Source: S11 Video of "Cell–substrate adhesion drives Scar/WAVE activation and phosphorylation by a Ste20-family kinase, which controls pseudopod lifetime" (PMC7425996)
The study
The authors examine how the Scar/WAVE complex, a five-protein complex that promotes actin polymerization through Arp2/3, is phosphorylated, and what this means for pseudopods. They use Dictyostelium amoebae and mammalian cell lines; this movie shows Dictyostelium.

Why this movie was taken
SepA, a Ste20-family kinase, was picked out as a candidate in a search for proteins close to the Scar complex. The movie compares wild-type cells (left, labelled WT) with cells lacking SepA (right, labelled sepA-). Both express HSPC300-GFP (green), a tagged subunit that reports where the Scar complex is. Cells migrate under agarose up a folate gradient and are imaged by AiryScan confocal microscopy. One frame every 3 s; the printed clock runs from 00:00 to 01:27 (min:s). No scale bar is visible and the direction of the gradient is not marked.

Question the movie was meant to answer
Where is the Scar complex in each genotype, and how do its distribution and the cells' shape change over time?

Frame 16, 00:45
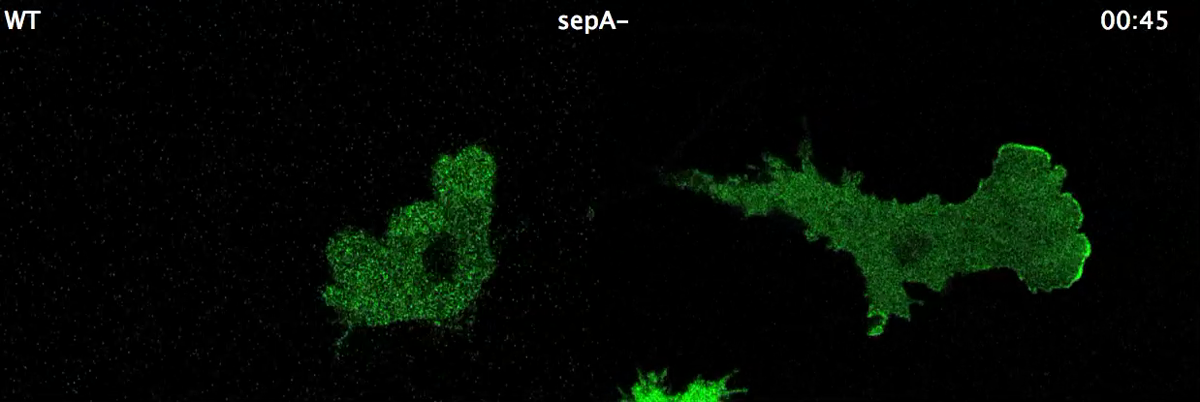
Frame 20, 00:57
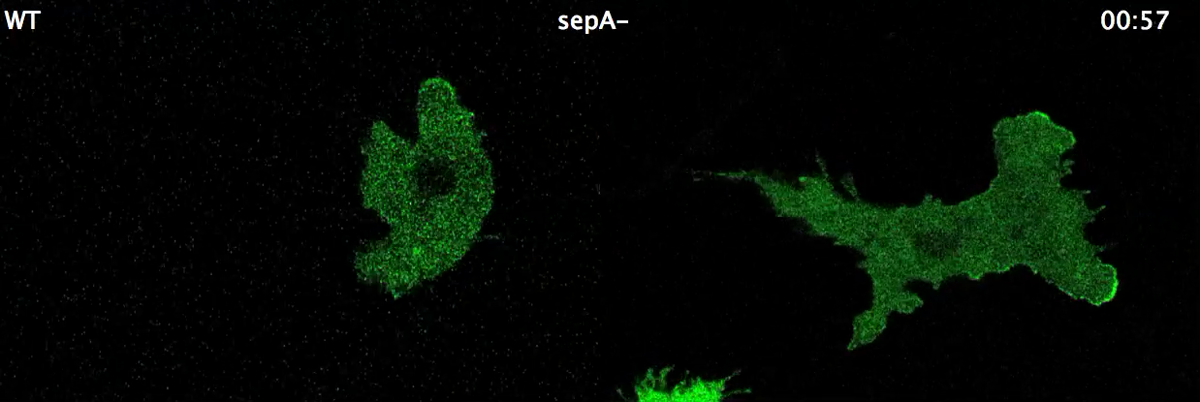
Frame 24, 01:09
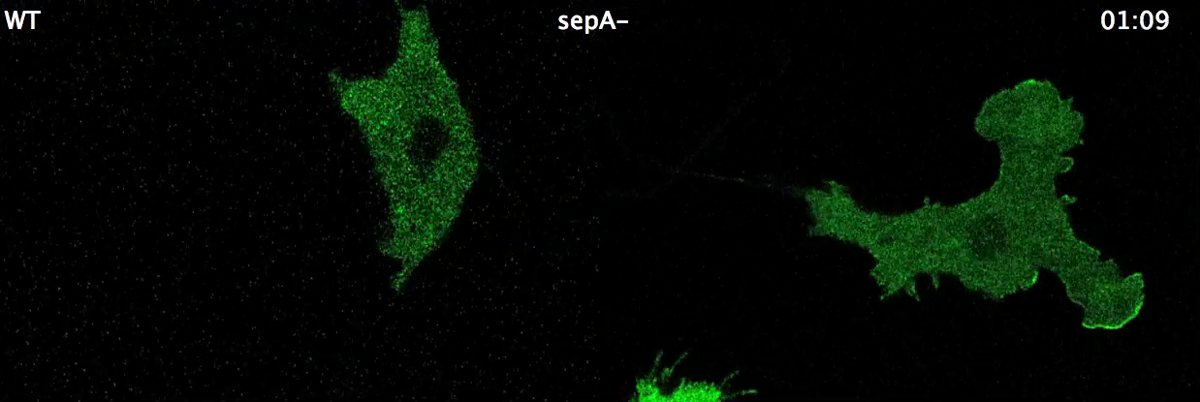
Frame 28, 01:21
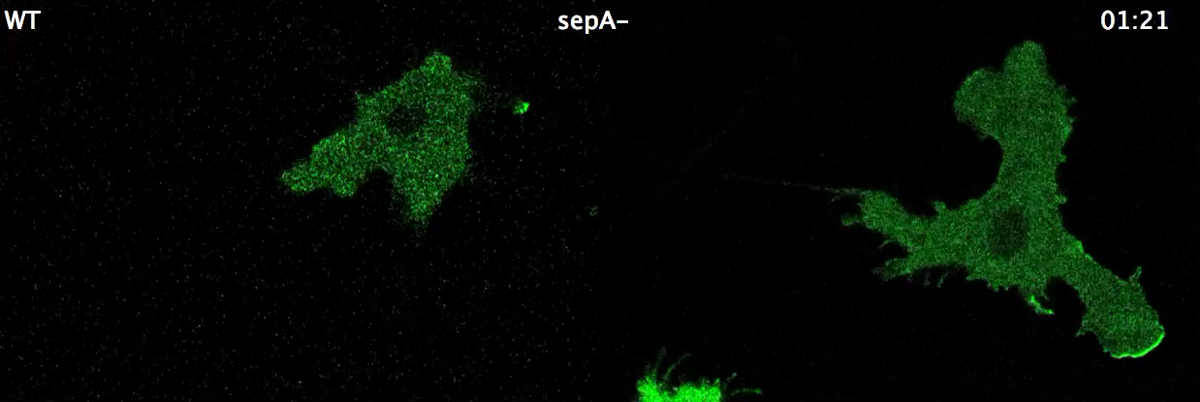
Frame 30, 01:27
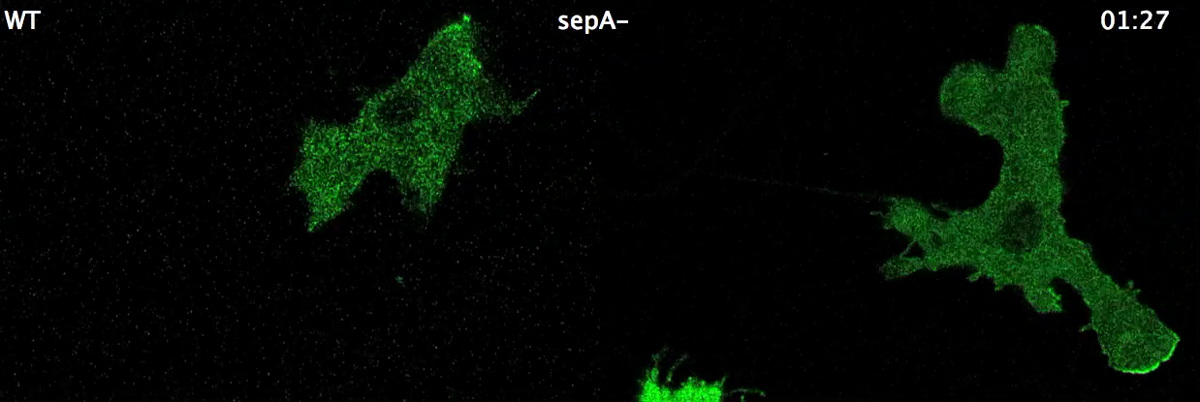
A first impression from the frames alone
Scar lifetime and extension speed run opposite ways: brief wild-type caps ride fast pseudopods, the lasting sepA- arc rides a slow front. The wild-type pseudopod capped at 00:39 to 00:42, and the one capped from about 00:57 to 01:03, each gain roughly one nucleus diameter per 3 s. The sepA- front advances only about a quarter of that per frame, both as a single arc and after it splits. The notes compare lifetimes but not speed. Established: Scar drives Arp2/3 actin assembly. Inference: longer Scar residence need not mean more protrusive force. Wild-type bursts may combine Scar with pressure-driven flow, while the mutant spreads a steady, low-rate protrusion over a wide edge. The sepA- nucleus nevertheless travels at least as far as the wild-type one, so fast bursts may be wasted on turning.

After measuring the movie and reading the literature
Mutant's lasting Scar front advances slowly and steadily
In one normal amoeba, brief Scar-capped pseudopods shoot out about three times faster than the long-lasting Scar front of one mutant cell lacking SepA, but cells of the same paper whose Scar cannot be phosphorylated do not clearly show this gap, so a general link between lasting Scar and slow edges is not established.

Cells crawl by pushing out actin-filled pseudopods, and the Scar complex marks the edge being pushed. The source paper says that Scar patches last longer without the kinase SepA. The first reader added that the lasting patch also moves more slowly. What could not be tested comes first: the movie holds one cell per genotype, no new sepA- patch could be followed from birth, and there is no actin, membrane or myosin signal.

In these two cells the contrast is real. All six wild-type events measured contain a step of at least 39 px in 3 s, for example 53 and 54 px and then a dead stop (one event is partly focus). All three sepA- fronts stay within 5-14 px. Large capped fronts have medians of 30 and 9.4 px, though a quarter of all wild-type cap-frames are as slow as the mutant. Scar brightness overlaps, so the slow edge is not Scar-poor. Scale, focus and frame interval cannot explain a threefold gap.

The mutant is not a poor traveller. Its nucleus covers 215 px in frames 8-29 against 170, on an almost straight path (251/255 px against 150/319). That wild-type bursts are wasted on turning describes these paths; it is not a demonstrated cause.

The DIC movie S10 partly repeats the contrast. One further sepA- front moves at about 0.33 um/s, and two of three wild-type lines burst at 20-27 px per step, but the third, a broad wild-type front, is slow. Whole-cell maximum protrusion there hardly differs.

The main evidence against a general rule is S5: caps with wild-type, unphosphorylatable and phosphomimetic Scar share the same median advance, although the paper reports longer patches for the unphosphorylatable form. These are also single cells, measured coarsely. S8 differs mainly in its fast tail. Normalised for size, the wild-type cell here is faster than all seven other fluorescent cells measured, so it, not the mutant, is the outlier.

The paper plots lifetimes but no edge speed for sepA-; Fig 5 implies slower mean extension for the phosphomutant without computing it. The inverse relation between growth time and rate, with constant rate during growth, is already published (PMC7725310).

Verdict: a real contrast between two cells, partly repeated, best read as a new example of a known relation. A SepA-specific effect on edge pace is possible but unproven; cell variation and the large size of sepA- cells (PMC9016623, abstract) are not excluded. Many cells, sub-second sampling and an actin marker would settle it.

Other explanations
1) Cell-to-cell or strain variation, with WT the unusual cell (about 30%). For: n=1; WT cap speed 0.063 cell lengths/s against 0.017-0.032 in the 7 other fluorescent cells measured, so sepA- is within the ordinary range. Against: bursts in 2 of 3 WT lines of S10.
2) Larger sepA- cells from delayed cytokinesis rather than Scar phosphorylation (about 10%). For: sepA-null with delayed cytokinesis (PMC9016623, abstract only); this cell is 1.67x the WT area. Against: I see one lasting nucleus-like hole (the rear hole shrinks and vanishes, taken as a vacuole). Not excluded.
3) Pressure or flow in the WT bursts, the first reader's idea (about 25% as a contributor, not exclusive). For: rod shape, sudden start and stop. Against: HSPC300 caps the tip during fast steps. Not testable here.
4) Zoom, focus or frame-rate artefact (under 5%). Scale explains at most about 1.3x; WT fractional area gain per frame is about 0.106 (median of) and 0.103 in S10.

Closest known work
Nearest: PMC7725310 (opened, passages). About 4000 pseudopods: constant extension rate requiring the Scar complex, growth time inversely related to rate, fast and slow pseudopods stop at similar sizes; under agar 0.71 um/s for 7.6 s, polarized cells 0.55 um/s for 11.6 s. Same: constant rate and the inverse relation. Different: no Scar patch signal or sepA- in the passages read. Left as new: only that a sepA- front, with Scar still on it, fits the slow end (2 cells).
PMC8700165 (opened, passages): unphosphorylatable Scar plus Abi gives longer patches and faster cells; no edge speed in the passages read.
PMC7425996 (source, opened): patch and pseudopod lifetimes, no edge speed for sepA-.
PMC9016623 (abstract only): sepA-null, delayed cytokinesis.
PMC5800805 (abstract only): pressure-driven blebs against SCAR pseudopods.

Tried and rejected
First edge-intensity analysis used too wide a mask and found no WT cap; replaced by a detector that finds the visible caps in both cells. A check stopped with an error after three lines and was rerun. DIC outlines in S10 and S4 are loose, so I rely on hand-placed lines; one sepA- line jumped (-16, 61, -30) and was dropped. S5 speeds are coarse (5 px steps, includes static caps); a first detector gave 0.98, 0.98 and 0.88 um per 3 s with 90th percentiles 1.62, 1.29 and 1.39. Whole-outline S5 maxima had 90th percentiles 2.75 (WT), 3.64 (S8A) and 3.80 (S8D) um, against a slow S8A. In S8 normalised maximum protrusion was lower in S8A (0.0295) than WT (0.0420), for it. Withdrawn: that sepA- speed is independent of patch age. Rejected: a different frame interval in the WT panel. 'Brighter means faster' does not explain the genotype gap, though within each cell the two correlate (0.74, 0.43).

